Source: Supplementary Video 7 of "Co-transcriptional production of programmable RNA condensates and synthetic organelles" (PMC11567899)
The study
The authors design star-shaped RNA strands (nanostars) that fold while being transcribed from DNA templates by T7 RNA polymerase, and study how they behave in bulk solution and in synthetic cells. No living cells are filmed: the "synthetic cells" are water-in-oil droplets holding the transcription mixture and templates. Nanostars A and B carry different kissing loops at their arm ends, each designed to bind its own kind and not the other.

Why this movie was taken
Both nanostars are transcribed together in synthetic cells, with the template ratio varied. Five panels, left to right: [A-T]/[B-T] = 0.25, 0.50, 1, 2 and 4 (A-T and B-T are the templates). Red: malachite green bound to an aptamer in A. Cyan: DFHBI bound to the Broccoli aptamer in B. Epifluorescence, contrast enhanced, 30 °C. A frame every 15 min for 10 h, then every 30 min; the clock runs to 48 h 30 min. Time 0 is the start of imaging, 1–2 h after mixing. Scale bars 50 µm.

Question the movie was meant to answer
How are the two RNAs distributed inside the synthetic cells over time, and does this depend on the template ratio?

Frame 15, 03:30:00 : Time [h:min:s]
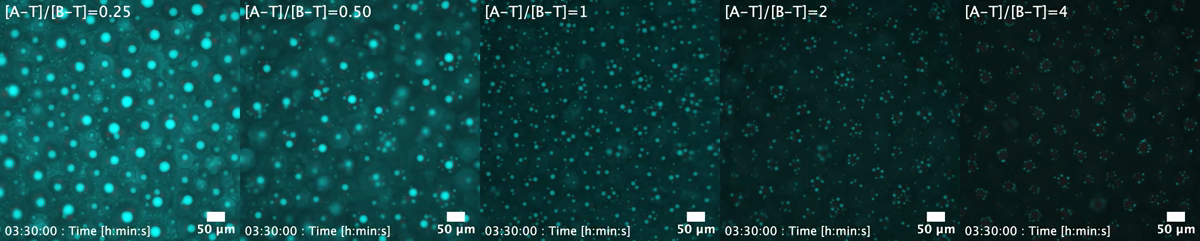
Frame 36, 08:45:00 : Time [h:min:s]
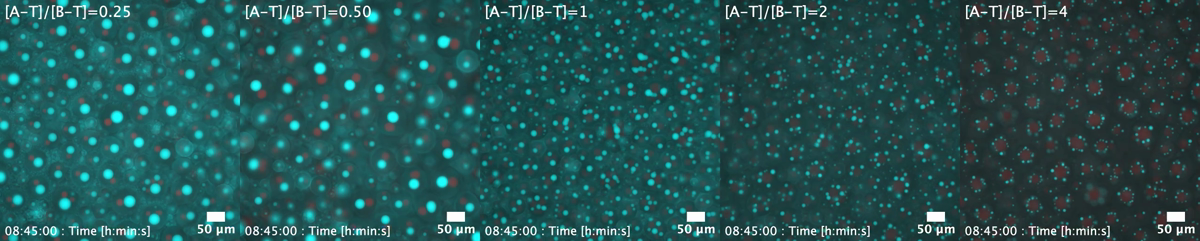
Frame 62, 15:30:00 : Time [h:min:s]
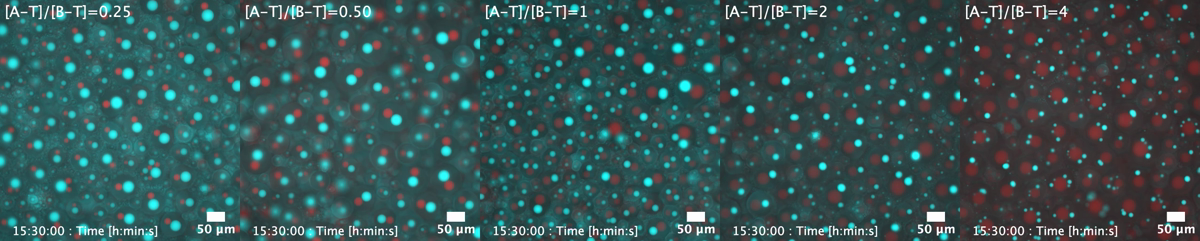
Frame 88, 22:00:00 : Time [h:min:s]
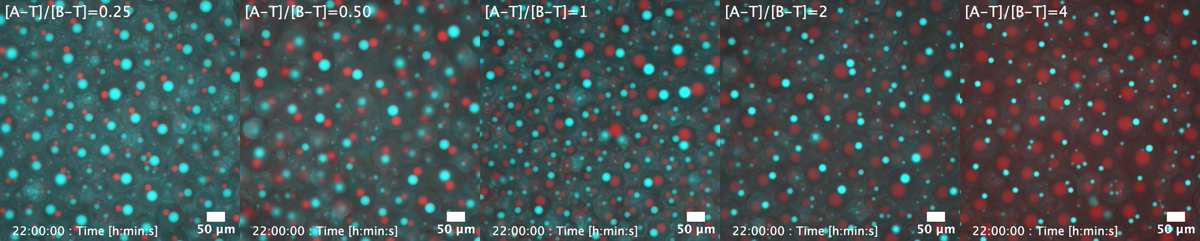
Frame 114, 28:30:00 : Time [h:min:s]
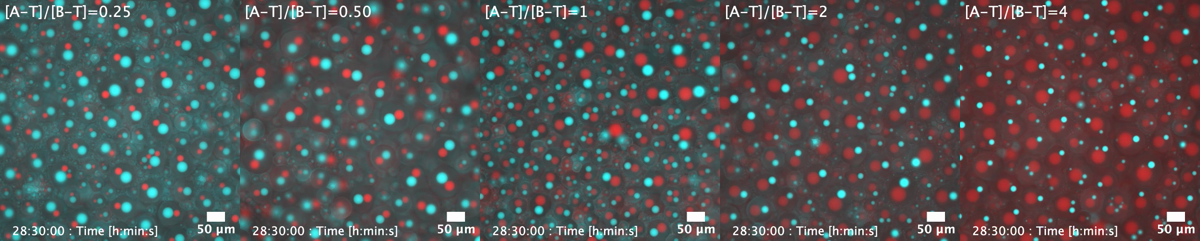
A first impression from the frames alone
B rings collapse toward the same side in many neighbouring synthetic cells. Seen: between 12:30 and 15:30 the B spots around A do not gather on random sides. In about two thirds of the close-up's readable A–B groups, they end on the same flank of A, and this shared bias is still plain at 19:30, with a minority pointing the opposite way. By-eye count, not a measurement. Inference: if B met only by random sliding on A, the side should differ from one synthetic cell to the next. A shared direction suggests that something acting across the sample (a slightly tilted chamber floor acting on dense RNA, slow convection, a thermal gradient, or droplets rolling as the field drifts) helps push B spots together. The ring-to-pair step may then be partly driven from outside and not set only by the RNA. The notes treat the gathering as sliding or settling and do not mention a common direction. Channel misregistration cannot explain it, because several B spots visibly move there from all around A.

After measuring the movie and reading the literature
RNA blob pairs point the same way
In two of five filmed samples, most paired RNA blobs in separate droplets end up pointing roughly the same way (72 of 89 and 62 of 72 pairs), so something shared across each field, not yet identified, helps to orient them.

The cause was not tested: no tracer, rotated capillary or second field per sample is available. What follows is about direction in five fields.

When two RNAs that do not mix are made in one droplet, small condensates of the minority species first decorate the larger one and then merge. If they met only by random sliding, the final partner should lie on a random side in each droplet. In two of five fields it does not: at 48:30, 72 of 89 pairs in ratio 2 and 62 of 72 in ratio 4 lie within 90° of a common direction, right to upper-right.

In ratio 4 the reader's impression holds across the whole field, but its timing is weaker. At 15:30 the bias does not beat a shifted-position null (p=0.135); at 19:30 it does (53 of 72, p=0.02). A small rightward dipole was already present at 8:15, before the collapse, and the large-A subset weakens at frames 120-150. The later strengthening may reflect turning, late mergers or different droplets in view; pairs were not tracked.

Ratio 2, which the reader did not mention, is the better case. The largest-B angle is random at 9:30 (R=0.03) and aligned by 12:30 (R=0.54), as B spots per A fall towards two, and the alignment is plain by eye. Ratios 0.50 and 1 are essentially random and serve as internal controls (37 of 66 and 67 of 115). Ratio 0.25 is weak and mixed.

A colour shift does not explain ratios 2 and 4, because the offset grows with separation. Mis-pairing fails the null, except in ratio 4 at 15:30. Net drift does not track the bias.

A cue shared across the field is therefore well supported for those two samples. Slow flow is my preferred but unmeasured reading; the capillaries were taped to a Peltier stage and not capped with mineral oil. Floor tilt is disfavoured by symmetry. Ratio 0.25 argues against a purely size-led swing. That outside forcing drives the ring-to-pair step is not shown, since single pairs also form in unaligned samples.

None of three testable other movies repeats it clearly, though few droplets could be scored. The source paper, the only paper opened, reports number and size; I found no mention of direction in the passages and figures read (S35 unopened as an image). Searches found no match. Beads inside droplets and a 90° turn of the capillary would decide.

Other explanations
1. Channel shift: not the main cause in ratios 2 and 4 (offset grows with separation; ratio 1 null). <5%. It may contribute to the small pre-collapse dipole. For ratio 0.25 it is mixed: subtracting 1 px removes the 19:30 bias (P=0.3) but not that at 48:30 (R 0.30, P=2e-4).
2. Mis-pairing or crowding: not for ratios 2 and 4 late (shifted-B null; single-B cells R 0.58 at 19:30, n=86, and 0.62 at 48:30, n=60). <5%. Not excluded for ratio 4 at 15:30.
3. Tilted floor: disfavoured by reasoning, not by a test; a spherical droplet cannot sense floor tilt and the pair's azimuth stays free. Flattened droplets could. About 15%.
4. Rolling with drift: net drift does not track the bias. Ratio 2 drifts about 1 px through frame 78 with the strongest bias; ratio 0.25 about 26 px with a weak one; ratio 4 about 17 px downward while B points right and up. Rolling without translation untested. About 10%.
5. Thermal, light or chemical gradient acting differently on A and B: B is rightward in ratios 0.25, 2 and 4, absent in 0.50 and 1. About 20%.
6. Another field-wide cause, or an orientation inherited from before the collapse (early dipoles above). About 15%.

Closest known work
Opened: only PMC11567899 (source). Same pairs; it reports their number, size ratio and sedimentation. Left as new: the shared direction in 2 of 5 fields and its timing.
Abstract openings only: PMC9091213 (surfactant gradients steer Janus emulsion droplets; deliberate gradient, free droplets), PMC9271122 (thermal orientation of Janus nanoparticles; simulation, nanometre scale), PMC10523216 (collective motion in convecting emulsions; no cargo orientation), PMC11289419 (orthogonal RNA condensates; direction not mentioned in what I saw). Five searches found no shared direction of condensate pairs across synthetic cells; that is limited to titles and abstracts in the open collection.

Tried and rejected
Rejected as the main cause in ratios 2 and 4: fixed channel shift, mis-pairing, net drift. Rejected: a bias limited to the close-up. Not trusted: drift values for ratios 2 and 4 after frame 150, which jump; late fields may also hold partly different droplets. First null run returned nothing and was rerun. Droplet centres were not measured, so I cannot say whether A, B or both are displaced. Individual pairs were not tracked; B spots moving round A were seen by eye only.

